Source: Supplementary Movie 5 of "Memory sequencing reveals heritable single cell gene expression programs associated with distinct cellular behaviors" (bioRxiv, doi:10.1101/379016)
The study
The authors ask how long differences in gene expression between single cells of a clonal cancer cell line last, compared with the time of a cell division. They combine RNA sequencing of many small clones with imaging and cell sorting.

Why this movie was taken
EGFR was hard to tag genetically, so human melanoma cells (WM989-A6 line) were labelled with a fluorescent anti-EGFR antibody, the cells with high signal were sorted by flow cytometry and plated on an imaging surface, and chosen cells were followed by eye. The movie shows transmitted light (brightfield, 20x) only, in a single cropped panel; EGFR was measured by fluorescence before and after filming and is not visible here. No drug treatment is described for this experiment. There is no nuclear marker; red dots appear to be the manual tracking marks on followed cells. Images were taken every hour for 8.67 days (208 frames in the file). No clock or scale bar is printed.

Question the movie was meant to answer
What becomes of a sorted EGFR-high cell and any descendants over the filming period, so that EGFR level at the end can be compared with the start?

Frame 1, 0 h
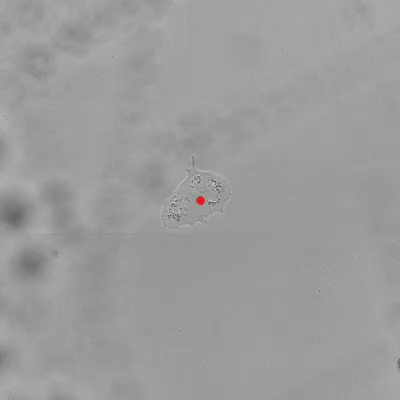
The subject is a human melanoma cell, sorted because it carried a lot of EGFR, a receptor tyrosine kinase at the plasma membrane that can feed growth signals into the RAS–MAPK and PI3K pathways. WM989 cells are known from other work to carry BRAF V600E, which already drives MAPK signalling, and only rare cells in the population express EGFR highly, a state linked to surviving BRAF inhibition. No drug is described here, so the question is one of memory: whether the cell keeps this expression state through time and any divisions, or drifts back toward the population average. Brightfield cannot report EGFR; it shows survival, shape, movement and division, which supply the lineage.

At the start, the cell has recovered from sorting enough to attach and flatten: it has a broad, thin body, small protrusions along one margin, and a slender process that could be a filopodium or a retraction fibre. Dark granules, probably vesicles, lipid droplets or pigment organelles, form two groups, each curving round a clearer area. Those areas could be two nuclei, in one binucleate cell or in two closely joined cells, or organelle-poor cytoplasm beside a single nucleus. The tracking mark says which cell is followed, not how many lie here. Nothing is rounded, so this is probably interphase.

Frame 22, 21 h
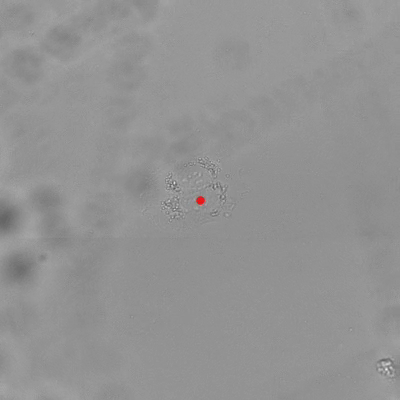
The founder spends its first day spreading and rearranging its interior, and it becomes likely that two cells lie here rather than one. The compact, well-defined edge gives way by 4 h to a margin so thin that it scarcely refracts light. By 21 h faint lamellar edges lie well beyond the granules, probably as actin-driven protrusion and new integrin adhesions flatten the cytoplasm after sorting and plating. Against fixed background shadows the patch hardly travels.

From 4 h the granules ring two clear areas, each holding small bodies that resemble nucleoli, and at 12 h a thin seam runs between them. The two areas turn about each other but stay joined, and by 21 h the granule ring is pinched where they meet. Two abutting cells, perhaps sisters from a division before filming, explain this best; a single binucleate cell is not excluded without a nuclear or membrane marker. No rounding or cleavage furrow appears, so any such division came before the first image. The mark lies on one of the two areas. Its EGFR state remains unknown.

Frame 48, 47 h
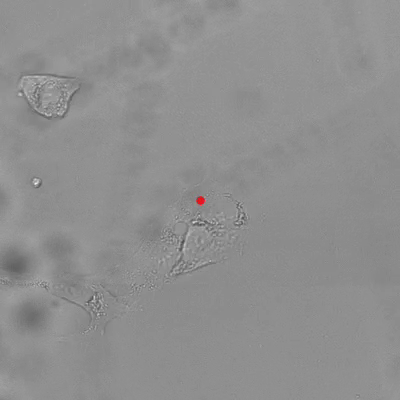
The marked cell divides. At 28 h it rounds into a smooth sphere while its partner stays flat, which settles that the early patch was two cells; a clear seam had already separated them from 25 h. By 29 h the sphere has become two respreading bodies joined by a thin strand, probably an intercellular bridge, and the mark follows only one of them. At 30 h the partner is itself a pair of bright, rounded daughters. Divisions about two hours apart suggest that the two starting cells were sisters, which tend to have similar cycle lengths in other cancer lines (PMC6299096), though their birth was not filmed.

The daughters respread by 32 h, probably as cortical tension falls and integrin adhesions re-form, and by 33–36 h four granule-bordered territories lie in one compact patch. So the sorted cells proliferate without drug, and one mark stands for one line of descent, not for all the progeny.

By 47 h the patch loosens: one cell has sharp, nearly straight edges, suggesting actomyosin tension between adhesions, while others stay thin. Other cells migrate in from outside, one now stretched close to the patch; their ancestry is unknown, and contact could make later lineage assignment harder.

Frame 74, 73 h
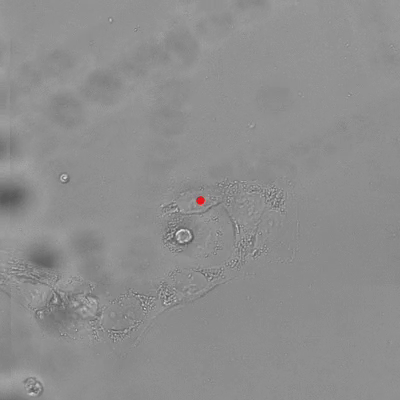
The marked cell divides a second time, within a wave that takes in the whole small colony. Neighbours go first: a rounded pair appears at 55 h, and a large sphere at 56 h is two bodies by 57 h. The marked cell, flat until 57 h, is a smooth sphere at 58 h, and by 59 h a much smaller round body sits at the mark against a flat granular cell, probably its two daughters. That is about 30 h after its division at 28 h. The daughters leave mitosis very unequally: one has respread within an hour, whereas the marked one stays round until 64 h and is flat at 65 h, perhaps because it is slow to rebuild integrin adhesions.

A larger neighbour stays rounded from 58 to 63 h, long for mitosis, then flattens without a visible division. From 64 h it holds a bright, sharply bounded sphere among its granules: perhaps a vacuole, an engulfed dying cell or a corpse lying on top. A small granular body that lay against cells beside the mark at 54–56 h is one possible source.

By 73 h about five thin cells abut, with nucleolus-like bodies in their clear centres, and they link to a neighbouring group, so some may be immigrants. The separate angular cell rounds into a smooth sphere at 48 h, probably entering mitosis, and leaves view by 50 h.

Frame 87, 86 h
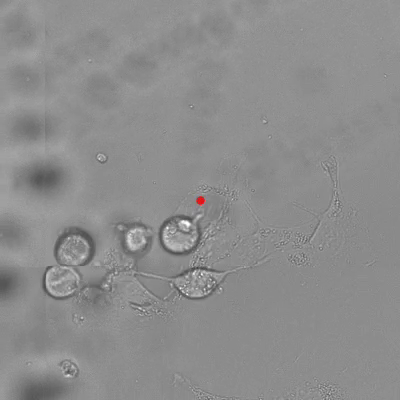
Several cells loosen their adhesions and round up, probably another wave of mitosis. Until 80 h the cells stay flat and extend straight-edged processes that join patch to neighbours. At 82 h one cell next to the marked cell swells into a large smooth bulge; by 83 h two rounded bodies lie there, and by 84 h they have flattened, which fits a complete division. A smooth sphere appears at the other side of the colony at 84 h, and by 86 h at least four more cells are rounded or contracted. One of these spheres carries a faint oblique band, perhaps a metaphase plate.

The smoothest spheres fit mitotic cortical tension, whereas the granular, two-tailed cell may be entering mitosis or merely contracting, and the small, knobbly one could be blebbing or dying. Nearly simultaneous rounding could also reflect stress; respreading as pairs would favour division. The flat boundary between two spheres lies on an image join, so it is no evidence of cytokinesis.

The marked cell takes no part: it is a flat spindle at 85 h and very thin at 86 h. The bright inclusion now appears within a rounded cell, favouring a vacuole or engulfed body over a loose corpse. Since neighbouring groups now intermingle, ancestry of the unmarked cells is less certain.

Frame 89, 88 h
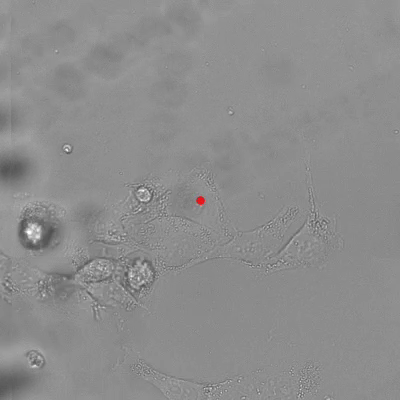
The rounded cells leave mitosis, some smoothly and some with violent blebbing. At 87 h the two-tailed cell and one smooth sphere erupt into large lobes. By 88 h an oval, flattening body and a knobbly one lie where the two-tailed cell was, which fits two daughters blebbing as cortical tension is released at the end of cytokinesis. The other lobed cell is a single compact, highly refractile body at 88 h, lifted out of focus. Apoptosis, in which caspase-activated ROCK drives actomyosin blebbing, would look alike at this stage, and no death marker is present; respreading would decide.

The cell with the bright inclusion divides quietly: at 87 h an oval body holding the inclusion lies beside a paler cell, and by 88 h it is spread thin around the inclusion. If the two are sisters, only one visibly inherited it. The lower outer sphere also gives way to two flattening bodies, probably daughters. No furrow was caught.

The marked cell stays flat, nearly 30 h after the rounding at 58 h, so it is not in step with these neighbours. If any of the blebbing cells do die, they cannot contribute to the final EGFR measurement, but whether they belong to the sorted lineage is uncertain.

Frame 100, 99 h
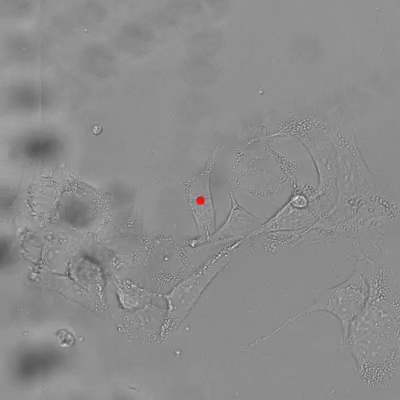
The marked cell divides a third time. It stays flat until 92 h, is one large smooth sphere at 93 h beside the cell with the inclusion, and is two smaller, equal spheres at 94 h, the mark staying on one. That is about 35 h after it last rounded. The sisters respread unevenly again: the unmarked one has flattened by 96 h, whereas the marked one stays round until 97 h and by 99 h is a slim spindle with a small angular cell nearby. Slow respreading after two successive divisions may reflect poor local adhesion.

Other cells divide too. A rounded cell at the colony's outer end shows a double band at 89 h and is two bodies at 90 h. A sphere on the other side at 96 h is two equal spheres at 97 h, with flat, seamed cells there at 99 h.

The blebbing seen at 87 h did not kill both cells: where the two-tailed cell erupted, flat granular cells lie by 89 h, so blebbing accompanied mitotic exit there. The other compact body is still knobbly at 90 h and then merges into the flat group, so its fate is open.

The view is centred on the marked cell, so its travel has to be judged against fixed background shadows.

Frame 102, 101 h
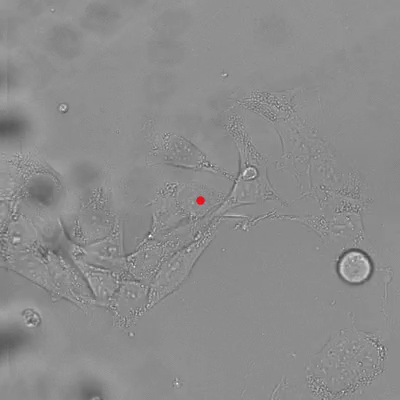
A cell at the edge of the group rounds up, probably entering mitosis. At 99 h it is angular, with a long trailing process, against a large flat granular cell. By 100 h its body has drawn into a bulb with one knobbed tail and a shorter one, and by 101 h it is a smooth sphere. This order fits integrin adhesions being dismantled while cortical actomyosin tension and osmotic pressure round the cell. Its smooth surface argues against blebbing death, but I see no chromosome plate or furrow. The large neighbour stays flat and parts from it, so the rounding is not a shared response.

The marked cell now reads as broad and thin rather than spindle-shaped, consistent with post-mitotic spreading. However, the granule-ringed cell, the spindle and the small angular cell rearrange so much between hourly frames that I cannot be sure which one now carries the mark. The inclusion persists in its cell, a useful natural landmark.

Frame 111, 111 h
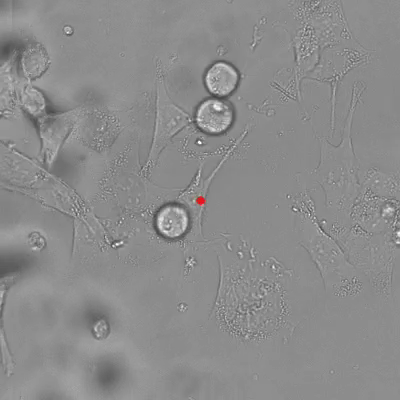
Several cells divide one after another, so the group as a whole is still cycling. The cell that rounded at 101 h becomes two equal bodies by 102 h, confirming mitosis, and flat angular cells, probably its daughters, lie nearby at 105 h. Another sphere at 107 h is a pair at 108 h. At 109 h a rounded cell shows a central band, perhaps its metaphase chromosome plate, and two paler bodies replace it by 111 h.

The large granular cell behaves differently: it rounds into an unusually large sphere by 107 h, shows a small knobbly partner at 109 h, then appears as one broad, flat cell at 111 h. Failed or unequal cytokinesis, perhaps of a polyploid cell, is possible, but overlapping daughters or blebbing would look similar.

The marked cell stays attached, extending long processes while a neighbour rounds against it. Two other spheres probably enter mitosis or have just divided; one contains a bright spot, possibly the old inclusion.

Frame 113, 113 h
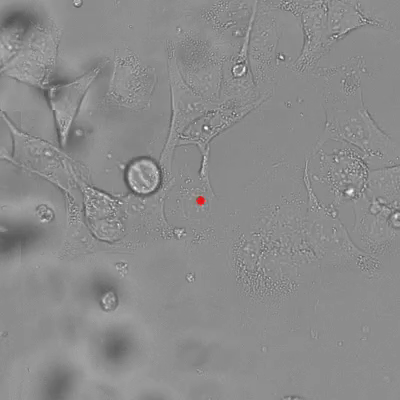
Three cells complete division almost together, and their daughters respread within about an hour. At 112 h the sphere against the marked cell has become two smaller, equal bodies, and the two outer spheres have become four. So those outer spheres were each in mitosis, not newly separated sisters. Only one of the four daughters holds a bright inclusion, supporting the idea that this body passes to a single daughter at cytokinesis. By 113 h these four have largely flattened, as actin protrusion and integrin adhesions probably replace mitotic cortical tension.

Another cell is now a smooth sphere with an oblique central band, probably condensed chromosomes at metaphase or early anaphase. It most likely came from the flat granular neighbour, which rounded in under an hour.

The large granular cell stays flat and apparently undivided, which leaves failed cytokinesis open. The mark sits on a very thin cell, either the marked cell respread or one of the new daughters, so its identity is uncertain.

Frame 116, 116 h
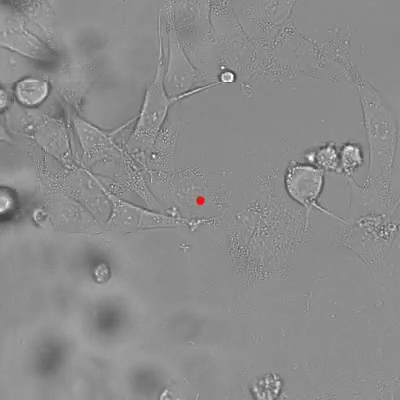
The sphere by the marked cell completes division, confirming that its oblique band was condensed chromosomes. Two small joined bodies replace it at 114 h, and by 115 h they have flattened into the group.

On the far side of the large granular cell, the granule-ringed cell contracts at 114 h and is a sphere at 115 h, with granules confined inside. By 116 h two similar, knobbly bodies sit there. Their equal size favours daughters blebbing as cortical tension relaxes after cytokinesis, but apoptotic fragmentation would look alike; respreading would decide. Its flat neighbour pulls in to an angular shape, then a smooth, swollen body on retraction fibres, probably entering mitosis. Another cell across the group rounds within an hour and shows a faint band, perhaps a metaphase plate.

The marked cell stays thin and undivided, and creeps away from the group relative to stationary debris. The large granular cell also stays flat, so division remains asynchronous.

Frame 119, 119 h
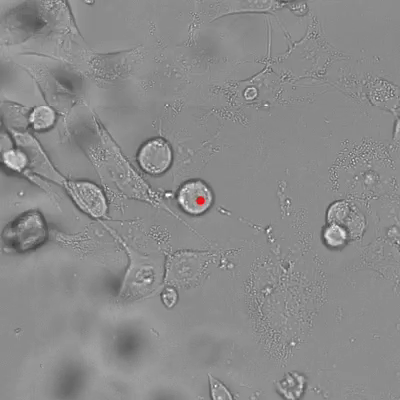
The marked cell itself now probably enters mitosis again, about 25 h after it rounded at 93 h. It is still thin at 118 h, with a process reaching toward the large granular cell, and by 119 h it is a smooth sphere with a beaded trail along that line, probably retraction fibres or membrane left on old adhesions. A close neighbour rounds in the same hour. It could be the unmarked sister from 94 h, cycling in step, but the two were not followed together and neither has divided yet.

The faintly banded cell becomes a pair by 117 h, confirming mitosis. The two knobbly bodies give way to flat granular cells, favouring post-mitotic blebbing over apoptosis. The outer cell at the edge of view is one large rounded body at 117 h and two joined bodies at 118 h.

The swollen cell on retraction fibres is a single isolated sphere at 117 h and three equal touching bodies in the same place at 118 h, the best sign yet of a tripolar mitosis; no other rounded cell lay close enough at 117 h to supply the third. By 119 h two of the three are flattening against each other or rejoining while one stays round. The large granular cell remains flat and undivided.

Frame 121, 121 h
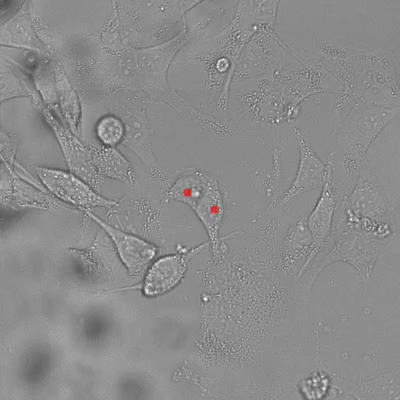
The marked cell completes mitosis, and for the first time both daughters are followed. The 119 h sphere is two touching, separately marked bodies by 120 h, and by 121 h both have flattened and still abut, with small bright bodies near their junction. They respread unevenly: at 120 h one daughter is still round while the other is already a spindle pointing along the trail left at rounding. In other cells, retraction fibres keep integrin contacts that guide respreading, probably as here.

This is the fourth time the marked cell has rounded and been replaced by smaller bodies, after 28, 58 and 93 h. At each earlier division the mark stayed with one daughter, so two marks now mean that this last division is displayed in full, not that the founder has only two descendants.

The neighbour that rounded alongside is two smaller bodies at 120 h; one sphere beside a flat granular cell at 121 h suggests uneven daughter spreading. Of the three bodies from the suspected tripolar division, one is still round at 120 h beside flat cells, and by 121 h only flat cells occupy the area. The large granular cell stays undivided.

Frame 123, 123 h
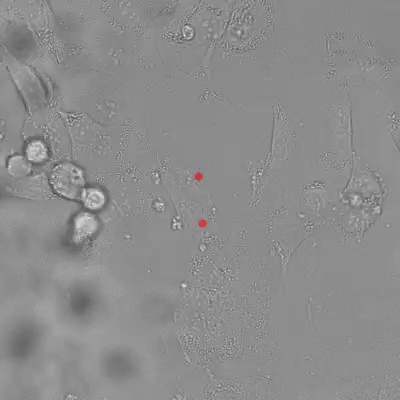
The two marked sisters flatten fully into early interphase, while unmarked neighbours keep dividing. By 122 h the sisters have drawn apart, and by 123 h they are so thin that they barely refract light, with no further separation. Probably, protrusion and new integrin adhesions replace mitotic tension; EGFR signalling could promote this spreading, but this movie cannot show it. Neither sister shows damage, so both remain candidates for the final EGFR measurement.

Beside them, a swollen cell on retraction fibres detaches its tails and is a sphere at 122 h. By 123 h two smaller, similar bodies lie nearby, probably its daughters, though the cluster has shifted and its angular partner has contracted as well. A second sphere, farther from the sisters, gives way to a pair in the same place, a more secure division. The lone sphere seen at 121 h is gone by 122 h, with flat cells in its place, supporting delayed respreading of one daughter. The large granular cell remains flat and undivided.

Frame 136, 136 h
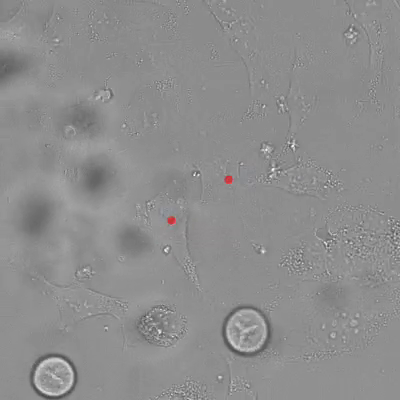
The marked sisters have become motile interphase cells. By 127 h they are narrow spindles joined by a fine process, perhaps a retraction fibre or stretched contact. They are farthest apart at 131 h, then flatten and come closer again by 136 h. Against fixed out-of-focus shadows, the pair shifts by about three rounded-cell diameters between 126 and 136 h, and the gap to the large granular cell widens, partly because that cell moves too. Cycles of actin protrusion and rear contraction probably drive this. Neither sister rounds in the 16 h since division.

Neighbours still divide. A sphere at 125 h shows two parallel bands, probably chromosomes separating in anaphase, and is a pair by 126 h; another rounded cell is paired by 129 h. At 136 h two new spheres appear: one has a single bar, a likely metaphase plate, the other a three-armed figure, probably a tripolar plate. With the three-body division at 118 h, this suggests extra centrosomes in part of the population, perhaps with polyploidy.

A granular, contracted cell stays rounded from about 127 h, too long for ordinary mitosis, so it may be arrested or dying.

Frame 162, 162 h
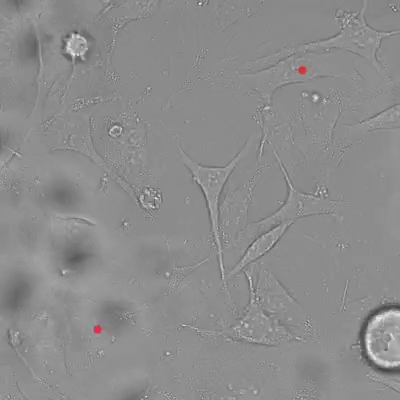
Both marked sisters divide almost together, about 24 h after their own birth. They are flat or spindle-shaped at 142 h. At 143 h one is a smooth sphere, and at 144 h its mark lies on a flattening cell beside a rough, contracted body, probably its sister. At 144 h the other marked cell is a sphere, and at 145 h it is two touching spheres. One daughter of each keeps a mark, so the marked cells are now cousins. Sisters of other cancer cells also cycle in step, probably because they inherit the same regulators (PMC6299096).

The two stay close until 151 h, crossing so tightly that I cannot be sure which is which, then separate. Against fixed shadows, one moves roughly seven rounded-cell diameters by 162 h and the other between four and five, probably by actin protrusion at the front and myosin contraction at the rear. Both are thin and attached.

The cell with the three-armed figure does not split: it keeps the figure at 137 h, blebs as one body at 138 h, and is one broad flat granular cell by 139–140 h. That suggests failed cytokinesis or mitotic slippage, which would raise its ploidy. The large granular cell contracts at 159 h and by 160 h is an enormous sphere with an irregular, branched dark figure, probably a multipolar mitosis. The contracted granular cell persists through 158 h.

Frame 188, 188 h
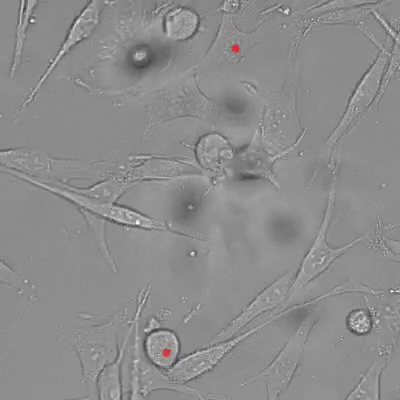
Both marked branches keep cycling, now out of step. One marked cousin rounds into a smooth sphere at 169 h and is two joined bodies at 170 h, the mark staying on one; this is about 25 h after the divisions at 143–145 h. It then flattens and stays in interphase with concave edges.

The other branch is harder to read. At 168 h two touching spheres lie beside a marked cell that still looks flat, and at 169 h the mark sits exactly where the two spheres meet. By 170 h flat cells lie there. Either the marked cell divided, or it slid against a neighbour's fresh daughters. At 188 h this marked cell is certainly a smooth, granule-filled sphere, as expected when adhesions loosen and cortical tension rises. I see no plate or furrow yet. Its cycle was about 44 h if the 168–169 h pair was not its own, or two short cycles of roughly 20–25 h if it was.

Against fixed shadows both keep migrating, and their separation levels off and then shrinks. Unmarked neighbours still proliferate: a cleaving doublet appears at 171 h, and touching spheres at 175 h are replaced by two abutting angular cells at 179 h. A rounded cell with large internal vesicles, seen at 184 and 188 h, looks more vacuolated than mitotic. The giant multipolar cell leaves view, so its outcome is unknown.

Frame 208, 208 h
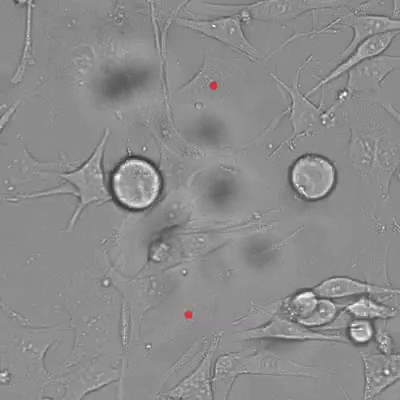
Both marked branches divide once more before filming ends. The sphere at 188 h is two smaller bodies at 189 h, the mark on one of them, which is flat by 190 h and a spindle by 191 h. A separate, larger sphere nearby at 190 h becomes its own pair at 191 h, so those spheres are a neighbour's division. The other marked cell, flat until 192 h, rounds at 193 h, is two joined bodies at 194 h and has respread by 195 h, about 24 h after its previous division. Each time the second daughter goes unmarked.

Both marked cells then stay attached: one is a spindle to 205 h and very thin by 208 h, the other flat with concave edges. Against fixed shadows both now travel little, perhaps because the culture is crowded. Two marks therefore show two surviving branches, and undercount the descendants.

Neighbours keep dividing: one sphere is a pair by 190 h and another by 204 h. Two unusually large spheres at 208 h probably come from broad cells with several nucleolus-like bodies, suggesting polyploid cells entering mitosis. The vacuolated cell is replaced by a small granular body, perhaps its remnant. Rounded bodies overlapping elsewhere since 195 h persist too long for one ordinary mitosis. Whether EGFR stayed high needs the final antibody measurement.

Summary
EGFR-high melanoma cells attach after sorting, flatten by protrusion and adhesion, migrate in interphase, and round up under cortical tension to divide, again and again. The founder patch is probably two cells from early on, and both divide at 28–30 h. The marked cell rounds and is replaced by smaller bodies at 28, 58 and 93 h, the mark following one daughter each time. At 119–120 h it divides with both daughters marked. Those sisters divide almost together at 143–145 h. One branch divides again at 169–170 h and 193–194 h, the other at 188–189 h, with a possible extra division at 168–169 h. Two marked cells are attached at 208 h in a much more crowded culture. Neighbours divide throughout, some blebbing violently as they leave mitosis and then respreading, some with multipolar figures. WM989 cells are known from other work to carry BRAF V600E, which could sustain this growth without drug.

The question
Partly answered. The sorted cell survives and proliferates: one marked branch passes through seven divisions in 208 h and the other through at least six, four of them shared. The marks show two lines of descent, not a census, because at every division except 119–120 h only one daughter stays marked. The divisions at 28, 93, 119, 144, 169, 188 and 193 h are clear as a sphere followed by two bodies. Less secure are the start (two joined cells or one binucleate cell), the cell carrying the mark around 99–113 h, which branch is which at 150–151 h, and the 168–169 h event. The movie cannot say whether EGFR stayed high, because brightfield does not report it; that needs the before-and-after antibody signal for these cells. Survival and division are not evidence of memory, but they set its scale: any EGFR state that persists must be passed on through six or seven divisions.

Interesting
First, these EGFR-high descendants are not slow cycling. Successive intervals between roundings are about 30, 35, 25 and 24–25 h, then about 25 and 24 h in one branch, so the later cycles are shorter, perhaps after recovery from sorting. The two starting cells divide two hours apart and the marked sisters about one hour apart, whereas the cousins then fall out of step. In a colon cancer line, cycle times correlate strongly between sisters (0.73) and not between mother and daughter (PMC6299096). Confidence is good for the times, low for any general rule from one lineage. Following every daughter, with a FUCCI reporter and final EGFR staining, would test whether cycle length and EGFR loss go together.

Second, some cells undergo multipolar mitosis: one isolated sphere is three equal bodies at 118 h, a three-armed figure at 136–137 h ends as one flat cell by 139–140 h, and the giant granular cell shows a branched figure at 161–162 h. This suggests extra centrosomes and polyploidy, with failed cytokinesis one way to regenerate it. In other cancer cells multipolar division often yields daughters of poor viability (PMC6422193), though some spontaneous ones survive with altered chromosome content (PMC13325660). I am fairly confident of the figures, less of their consequences. Labelled histones and centrosomes, plus single-cell DNA content, would test it.

Third, a bright inclusion seen from 64 h seems to pass to only one daughter at 112 h. It may be a vacuole or engulfed corpse, distributed unequally. Confidence is low because its continuity is inferred; lysosomal and membrane dyes could identify it and show whether daughters' fates differ.

